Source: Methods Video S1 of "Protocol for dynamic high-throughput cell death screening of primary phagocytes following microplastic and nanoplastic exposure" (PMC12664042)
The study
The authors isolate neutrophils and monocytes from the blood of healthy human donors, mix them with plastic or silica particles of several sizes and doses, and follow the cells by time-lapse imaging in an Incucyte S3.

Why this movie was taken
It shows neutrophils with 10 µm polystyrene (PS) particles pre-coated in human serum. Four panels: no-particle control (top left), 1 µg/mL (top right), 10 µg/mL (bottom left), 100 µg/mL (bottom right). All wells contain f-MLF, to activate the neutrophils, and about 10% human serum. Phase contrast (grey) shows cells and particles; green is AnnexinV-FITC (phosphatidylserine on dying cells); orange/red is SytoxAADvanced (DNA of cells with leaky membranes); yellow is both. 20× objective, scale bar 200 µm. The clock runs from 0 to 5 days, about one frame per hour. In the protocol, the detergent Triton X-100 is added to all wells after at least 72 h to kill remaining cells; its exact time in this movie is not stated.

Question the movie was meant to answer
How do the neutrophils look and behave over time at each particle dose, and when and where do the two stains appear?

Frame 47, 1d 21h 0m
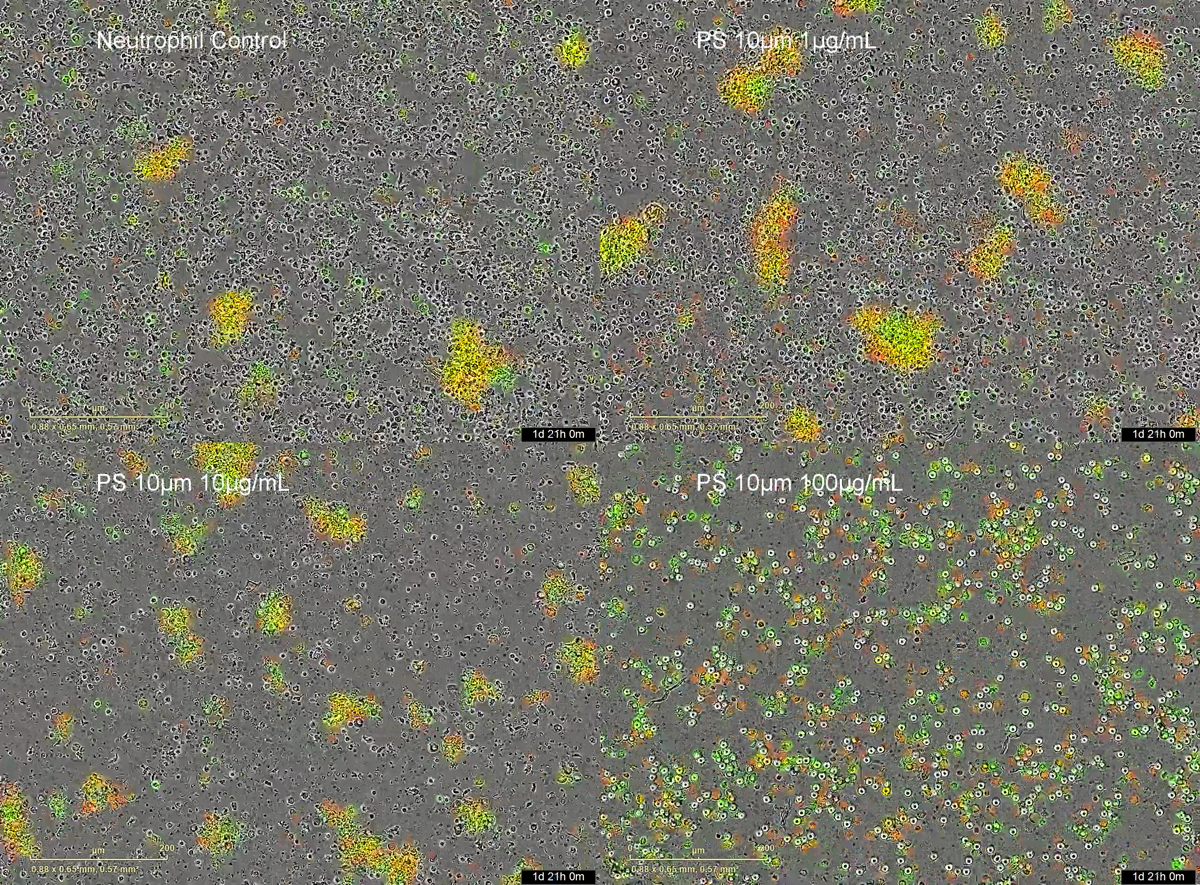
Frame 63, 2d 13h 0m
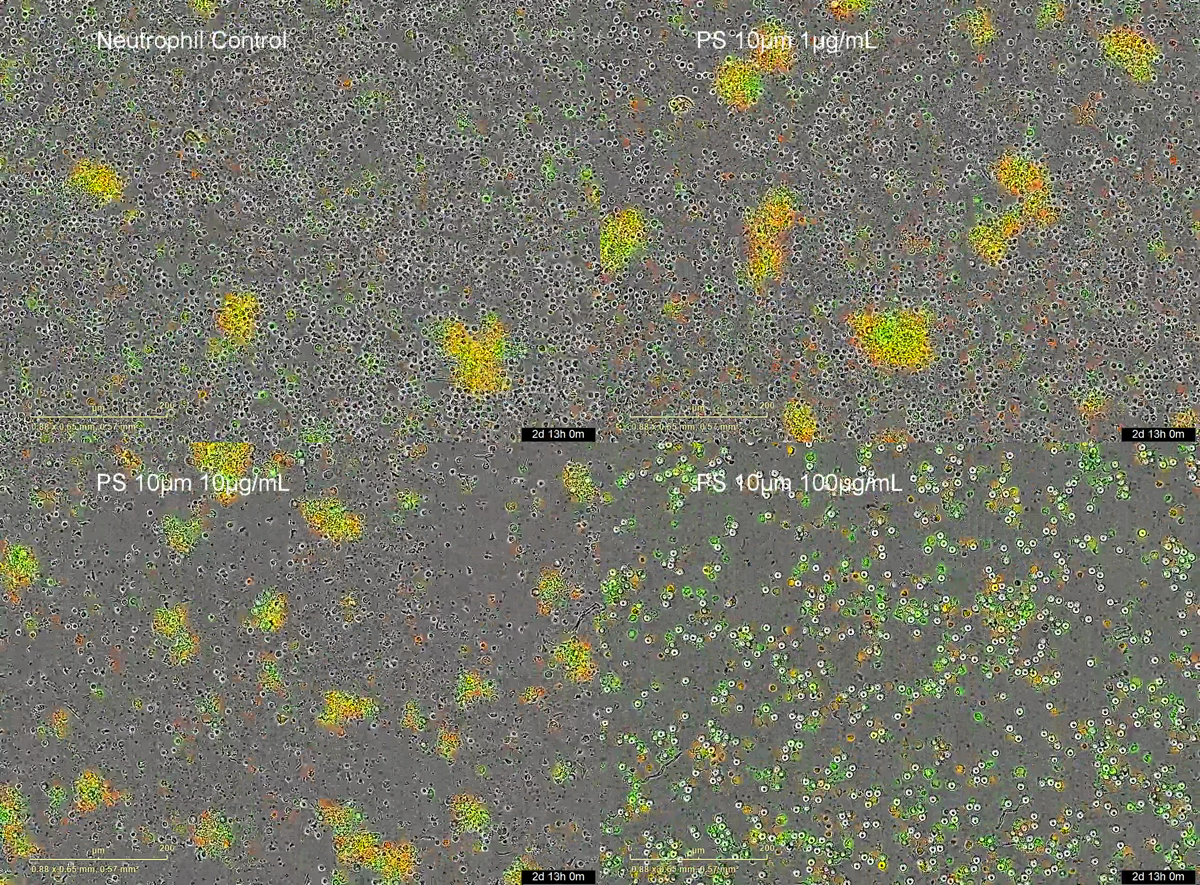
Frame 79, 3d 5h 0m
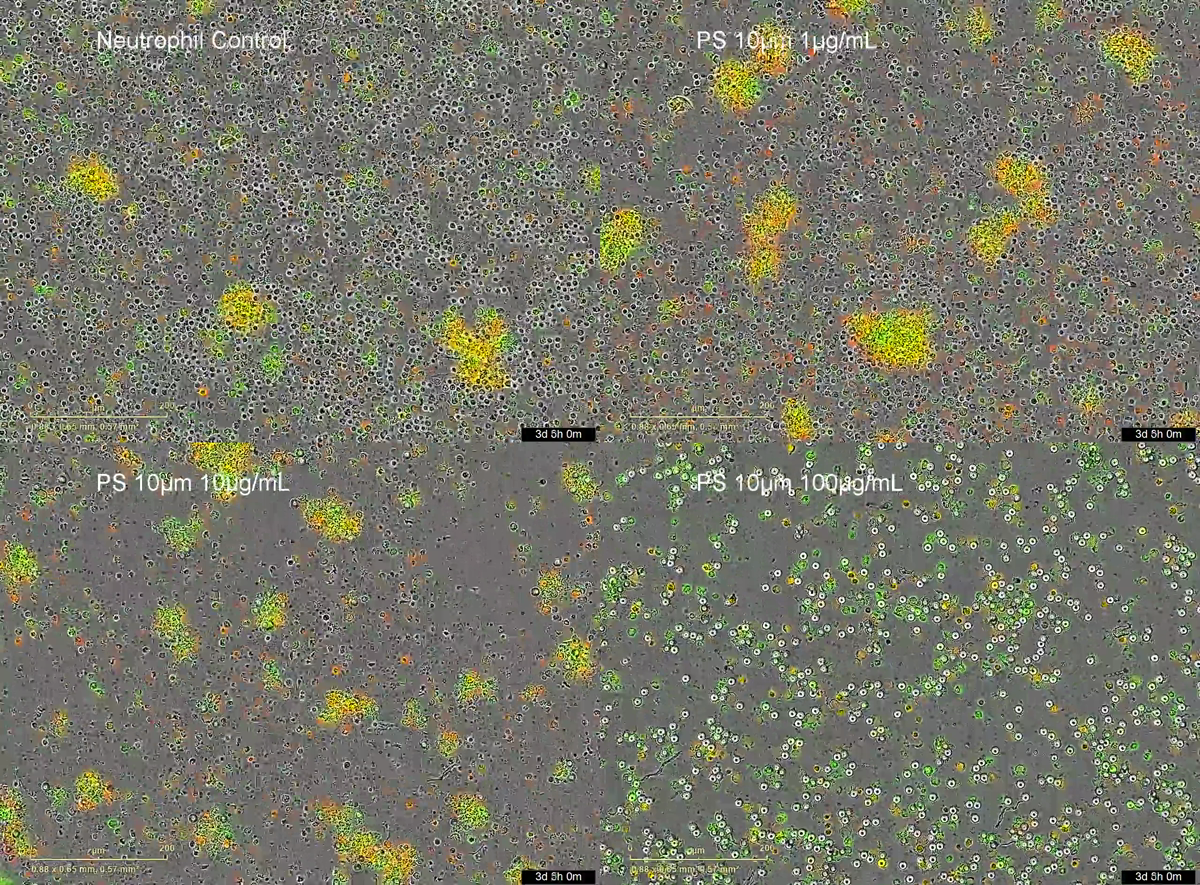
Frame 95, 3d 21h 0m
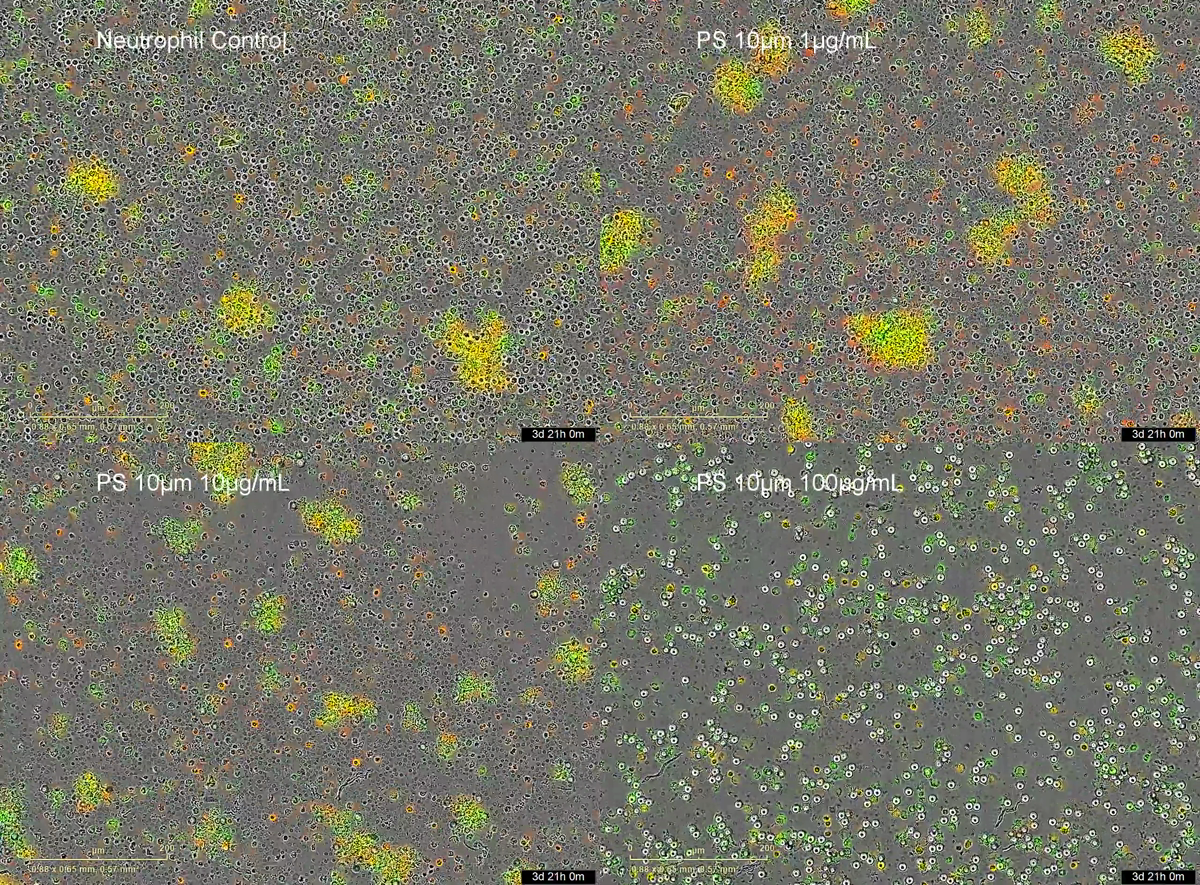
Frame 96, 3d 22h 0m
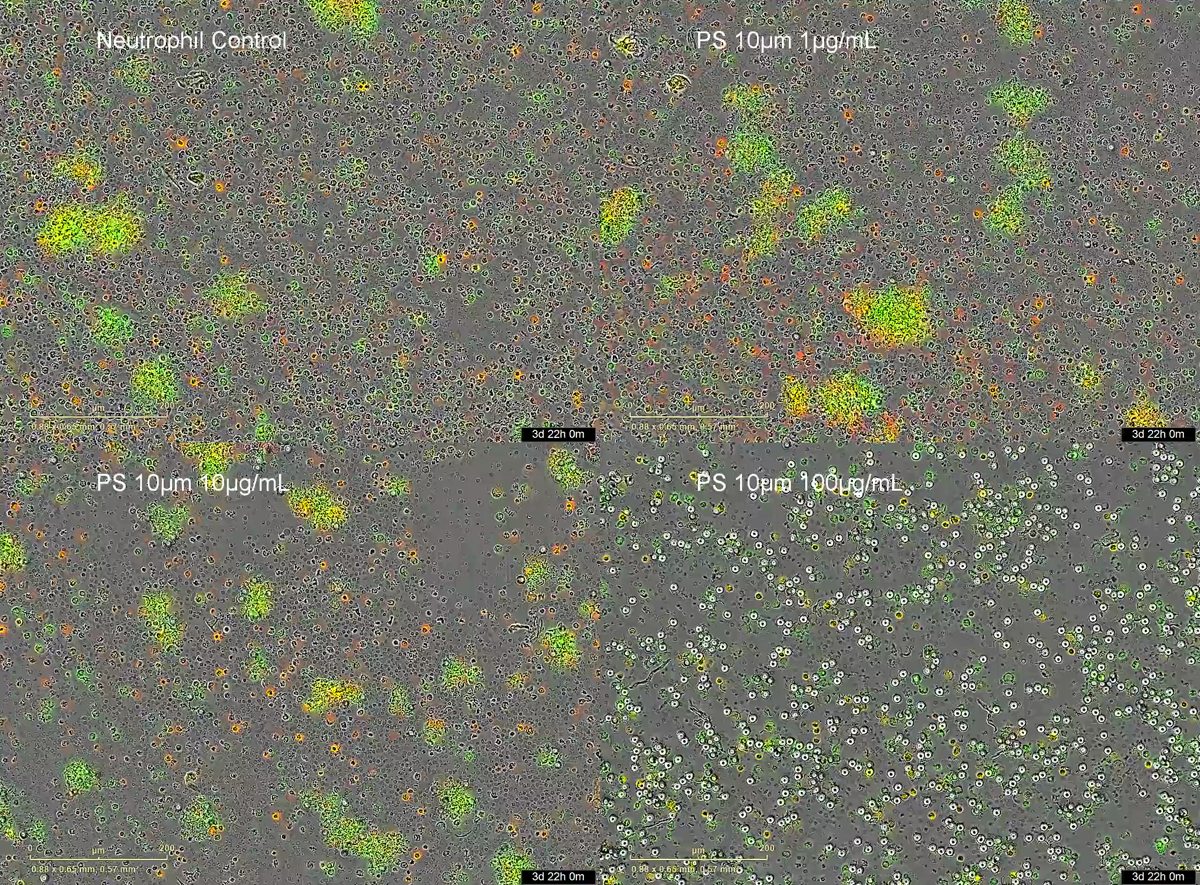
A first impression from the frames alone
A few very large, motile, macrophage-like cells in a neutrophil well, one leaving a dead clump and outlasting everything around it. Seen: at 43-45 h a large outlined body, roughly 30-40 µm against the scale bar and much wider than the neutrophils, sits where the clump's Sytox-rich fringe had been. It changes from round to elongated, moves away by roughly 100 µm or more by about 54 h, then stays put. It keeps its place relative to the left-edge clump across the 94 h disturbance, although many other clumps are rearranged. A second similar outlined body is visible nearby from about 95 h. The outlines carry some stain or contain cell-sized granules. Known: blood monocytes contaminate neutrophil preparations, can become large adherent macrophages over days, and clear dead cells. Inference: this may be a contaminating monocyte-derived macrophage, or a fused cell, that ate part of the clump. If so, part of the clearance or transport attributed to neutrophils has another agent. The notes did not describe this cell.

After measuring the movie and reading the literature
Suspected giant macrophage is more likely drifting debris
One large outlined object really does wander among the neutrophils and stop, but it entered the picture already coloured, resembles flakes seen at the first time point, and its supposed companion appeared only when detergent was added, so it is more likely pushed-about debris than a macrophage.

What cannot be tested comes first. There is no cell marker, no nuclear count and no separate colour channel, so the identity of this object is inference from one body in one of four wells.

The object exists. In the 1 µg/mL well a rimmed, granular yellow body about 31-37 µm across lies beside the left-edge clump around frames 45-49, moves upward, settles by about frame 55-59 and persists. The first reader's origin is wrong: followed hour by hour, it enters from the left edge at frame 35, meets the clump at 37-38, separates and returns, and leaves at 49-50. Nothing shows that it ate part of the clump.

The second similar body is not a slow companion. Signal in its region is 22-28 in the four sampled frames before 96 and 76-81 in the three after, and the region was already in view. Frame 96 is clock 94 h; Figure 6 puts detergent at 93 h with the after-image at 94 h. Its arrival with pipetting is the simple reading; what it is made of is unknown.

Why debris? The body carries both colours from its first full frame. At clock 0 h, 46 yellow patches over 200 px² are present across 4 of 4 neutrophil wells, including the particle-free control. By eye about 13 of the 46 are plate-, rod- or wedge-like and about 4 closely resemble the body; most of the others look like granular mats. One similar plate is visible in the control at frame 85. The body alternates between broad and thin views, and its size and rim survive detergent.

Several results go the other way. Its largest step, about 82 µm, exceeds the 17 µm/h p90 for large clumps at that time. The surrounding cells become steadier at frames 56-58, close to when the body stops, but a neighbour patch still changed until at least frame 77, so exact synchrony is not shown. Template matching across the detergent step was inconclusive. The absence of flakes in the monocyte movie is confounded by different display scaling. I could not trace the body to a particular time-0 flake, and pushing by neutrophils was not seen directly.

A contaminating macrophage remains possible, about 15%: purity is only about 90%, and macrophage clearance of swarm debris is established (PMC8152805). Debris is favoured at about 70%. The paper does not describe the object in what I read; the Figure 9 caption notes time-0 autofluorescence in one replicate, which may or may not be this material. I score it as an artefact of low interest.

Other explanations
1. Contaminating monocyte-derived macrophage or fused cell: about 15%. For: purity only 'minimally 90%', sticky PBMCs named as contaminants; size, shape change and the large single step fit; stain could be eaten cargo. Against: already stained on entry; stops and never moves again in frames 59-95; outline not visibly lost after detergent, though dead neutrophil outlines persist too, so this is weak; no such cell in the monocyte frames viewed, also weak because medium, density and display differ.
2. Small cluster of dead neutrophils or NET material: about 12%. For: granular contents and orange fringe in frames 36-45. Against: sharp continuous rim from about frame 54. Overlaps with the debris reading.
3. Bubble, living fibre-like contaminant or compression artefact: about 3%. Against: followed over 80 frames with internal texture.
Second body (n = 1): arrived or resettled with pipetting (timing seen; nature untested). The paper warns of undissolved Triton flakes; a match is not shown.

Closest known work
Nearest opened: PMC8152805 (passages), human neutrophil swarms with monocytes in vitro; its introduction states that monocytes and macrophages join the swarm edge and clear debris including apoptotic neutrophils. Same: proposed agent and clusters. Differs: labelled cells on bioparticle arrays, not an unlabelled body over days. PMC10777075 (opened, keyword passages): late neutrophil swarms on chip; no mention found of debris or contaminants like this. PMC12664042 (source, opened): acknowledges PBMC contamination and time-0 autofluorescence, not this body. What is left as new: nothing of biological weight, only an undescribed debris-like object in one well. Searches in checks gave no direct match.

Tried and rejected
Comparison of time-0 patches with the monocyte movie (46 against 0) is not used as evidence: peak yellow there is 49 against 215 here, so display scaling or wash steps may explain it. Template matching of the body over the detergent step was inconclusive: a frame-94 template scores about 0.15 after 96; a frame-97 template scores 0.77 at 96 and 0.46-0.49 at 76-82. So preserved internal texture is not claimed. 'Stops exactly with its neighbours' was narrowed after a check. Segmentation fails while the body touches the clump (45-49). An orange streak at a tile edge in a check, at first suspected to be the second body, belongs to another clump. Following the control plate through time failed: the picture limit was reached.

